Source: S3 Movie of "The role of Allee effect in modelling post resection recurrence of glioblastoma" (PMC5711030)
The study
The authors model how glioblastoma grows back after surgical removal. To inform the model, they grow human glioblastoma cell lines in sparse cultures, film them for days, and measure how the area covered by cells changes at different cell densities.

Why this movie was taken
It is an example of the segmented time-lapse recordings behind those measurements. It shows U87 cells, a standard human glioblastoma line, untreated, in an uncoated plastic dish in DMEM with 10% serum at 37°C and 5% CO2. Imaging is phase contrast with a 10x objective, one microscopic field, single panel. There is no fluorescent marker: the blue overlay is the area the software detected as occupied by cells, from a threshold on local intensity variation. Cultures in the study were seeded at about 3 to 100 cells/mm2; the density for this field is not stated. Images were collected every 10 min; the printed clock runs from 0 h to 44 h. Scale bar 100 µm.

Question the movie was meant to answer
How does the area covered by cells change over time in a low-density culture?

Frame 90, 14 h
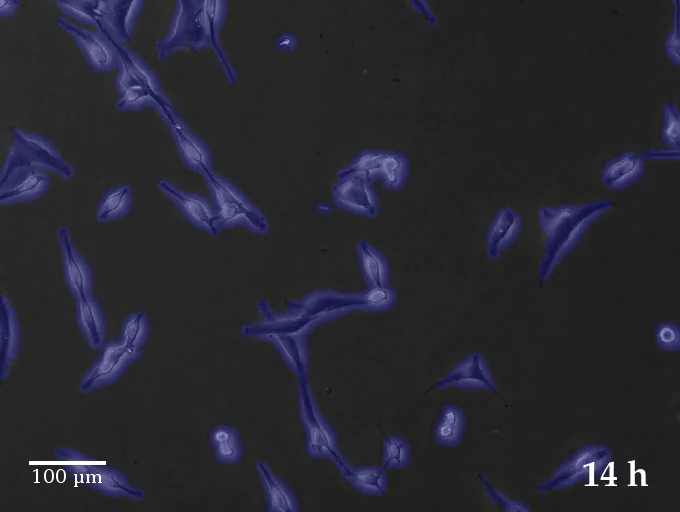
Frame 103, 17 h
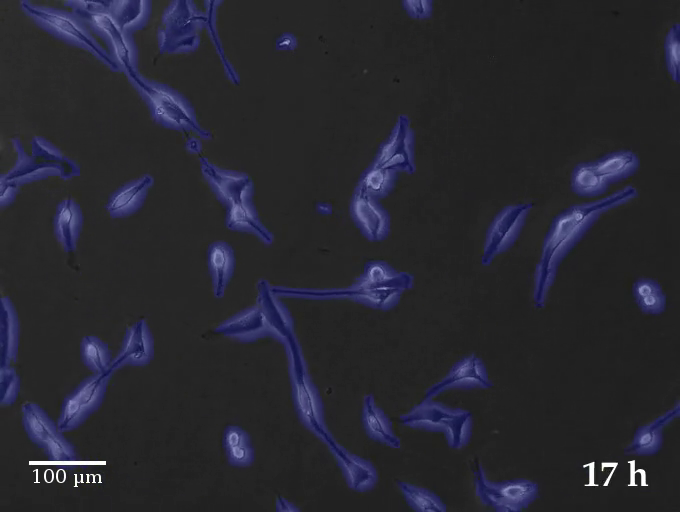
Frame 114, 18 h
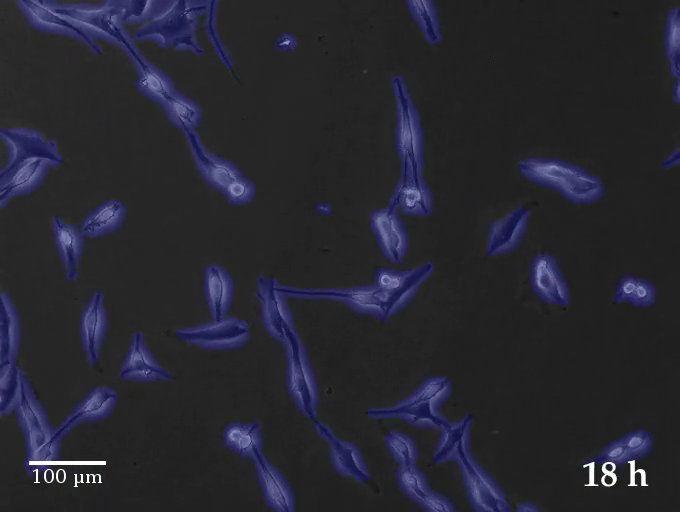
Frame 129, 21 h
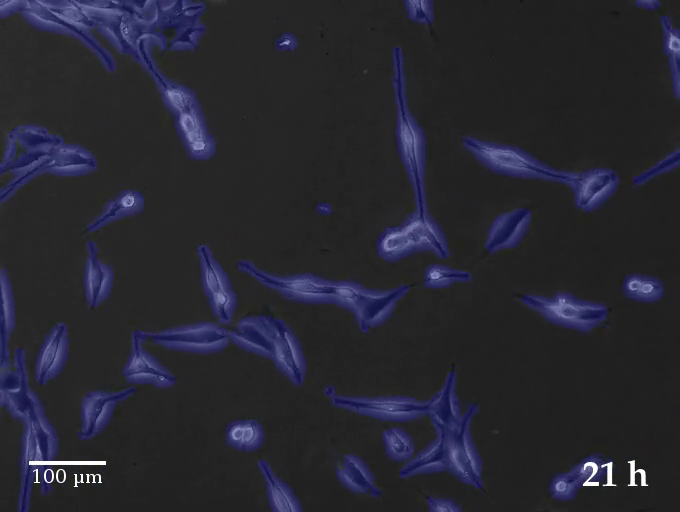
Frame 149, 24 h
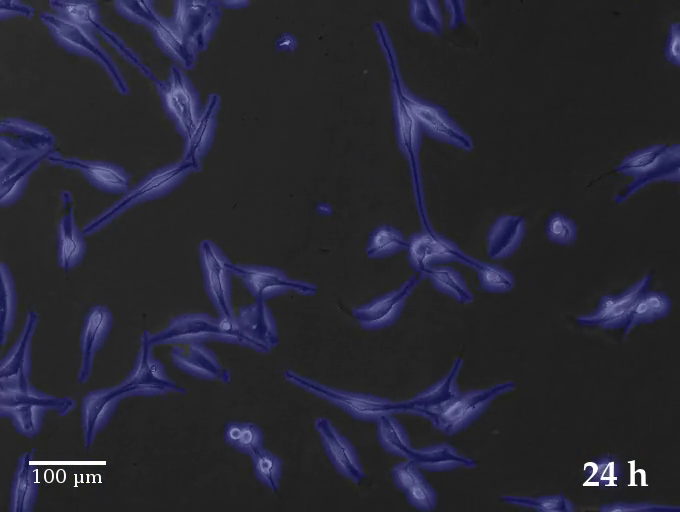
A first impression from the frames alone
One flat cell stays in place for about a day without dividing, then docks on a chain whose tip later carries a bright sphere. From about 14 h to 38 h a small, flat, lens-shaped cell appears in the same spot in nearly every sampled frame. It drifts only by about a cell width and shows no rounding or division, while its neighbours crawl hundreds of micrometres and many divide. The notes never discuss it. A still, spread, non-dividing cell in a moving culture suggests a quiescent, senescent-like or unusually adherent state. Around 39 to 41 h the branched chain takes it in, and at 43 to 44 h a bright sphere sits near the same place, so contact may have preceded cell-cycle re-entry. That last link is a guess, because identity inside the chain is uncertain.

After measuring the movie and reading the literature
A near-still tumour cell rounds up, fate unseen
One glioblastoma cell stayed within a patch about 40 micrometres wide for about 31 hours and then rounded up, perhaps to divide, but the film ends before its fate is seen and nothing shows that it was dormant or that contact woke it.

What is missing comes first: this cell was not seen to divide, there is no cell-cycle marker, and it is one cell.

Among crawling U87 glioblastoma cells, one small flat lens-shaped cell stays put. It is continuous in every sheet from frame 70 to the end. For 31 h, to frame 257, it kept to a patch about 40 um wide without dividing. A fixed speck moved at most 4 px, and on the same frames one neighbour moved 91 um against 7 um for this cell. Stillness was marked but not unique: in 4 h windows a fifth of the other isolated objects were as still, and one triangular cell moved only 30 um in 10.5 h.

The first reader was right that a bright sphere appears where the cell docked. It appears to be this cell: flat at frame 257, bright at 258, rounded until 270. Whether it is in mitosis is open. Of 20 round or bright objects that a detector found elsewhere in the field, 11 split, 4 did not and 5 were unreadable. The lens ring is as wide as the smaller of four dividers I measured, but its rim is dimmer, and the detector missed it. A small cell beside it rounded twice and re-spread without a visible split. In my first draft I gave this cell a ring size that belongs to another cell; that is withdrawn. I put mitosis at about 60%, inferred.

Dormancy broken by contact is not supported. Covered area doubles in about 39 h, so 31 h without division is unremarkable. Docking came only 3.2-3.7 h before rounding. If the rounding is mitosis, DNA replication began before docking, since S plus G2 takes longer than that (established knowledge). If it is not mitosis, no re-entry happened. An earlier contact with a long neighbour, frames ~185-209, was followed by at least 8 h without rounding, though that is a single event. Earlier temporary quiescence, a sticky patch of plastic and a mechanical effect of docking remain untested.

The full sequence was not found in the one other cell movie, GBM1 (0 of 1). The source paper shows the cell unmarked in Fig 2A and analyses only area and growth. Spontaneous quiescence of variable length in cancer cells (PMC8703172), rare non-dividing survivors and heterogeneous U87 displacement are already in print. What remains is one anecdotal trace.

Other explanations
Reversible rounding, or death or arrest after rounding: about 35%. For: 4 of 15 readable objects did not split, the neighbour rounded and re-spread twice, dim rim, no split by the end. Against: wider ring than the re-spreader, sustained for 2 h. Temporary quiescence ending by itself before docking: about 20%, overlaps both readings; fits a long stay, untested without a reporter. Senescence: about 7%; no division in 31 h fits, but the cell is small, and mitosis would exclude it. Contact-triggered cycle re-entry: about 3%; timing speaks against it if the cell is in mitosis. Docking causing the rounding mechanically, without the cycle: about 10%, untested. Local sticky substrate as a contributor to stillness: about 10%, untested. Identity swap: under 5% to frame 257, about 10% at the final ring.

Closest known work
All five opened as passages. Nearest: PMC8703172, spontaneous temporary G0 of variable length in prostate cancer cells in ordinary culture; same idea of variable non-cycling time, but with a G0 reporter, which this movie lacks. PMC13624361: 39 of 4,000 untreated breast cancer cells survived 72 h undivided; here the wait is about 31 h and ends in rounding. PMC7569913: highly heterogeneous single-cell displacement in U87; same line, no link to the fate of one cell. PMC6299096: variable intermitotic times in colon cancer cells, sister fates not explained by proximity. PMC5207515: a model arguing that go-or-grow is unnecessary in glioblastoma. Left as new: only one anecdotal U87 trace; no new principle.

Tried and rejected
Ring size 16 px and peak 161 for this cell, in the first draft: wrong cell, withdrawn after remeasurement; the same draft also mispaired a 16 px detection at frames 20-26 with the division near (410,302). Overlap tracking on the raw mask lost the cell at mergers. First drift template missed the speck (match 0.007); repeated correctly. First motility comparison included debris and edge objects, refiltered. Back-tracing to a birth at frame 24 failed in the chain. Spread area did not fall (tight-mask medians 654 to 854 px), but spread area is not mass, so it is not used as evidence of growth.

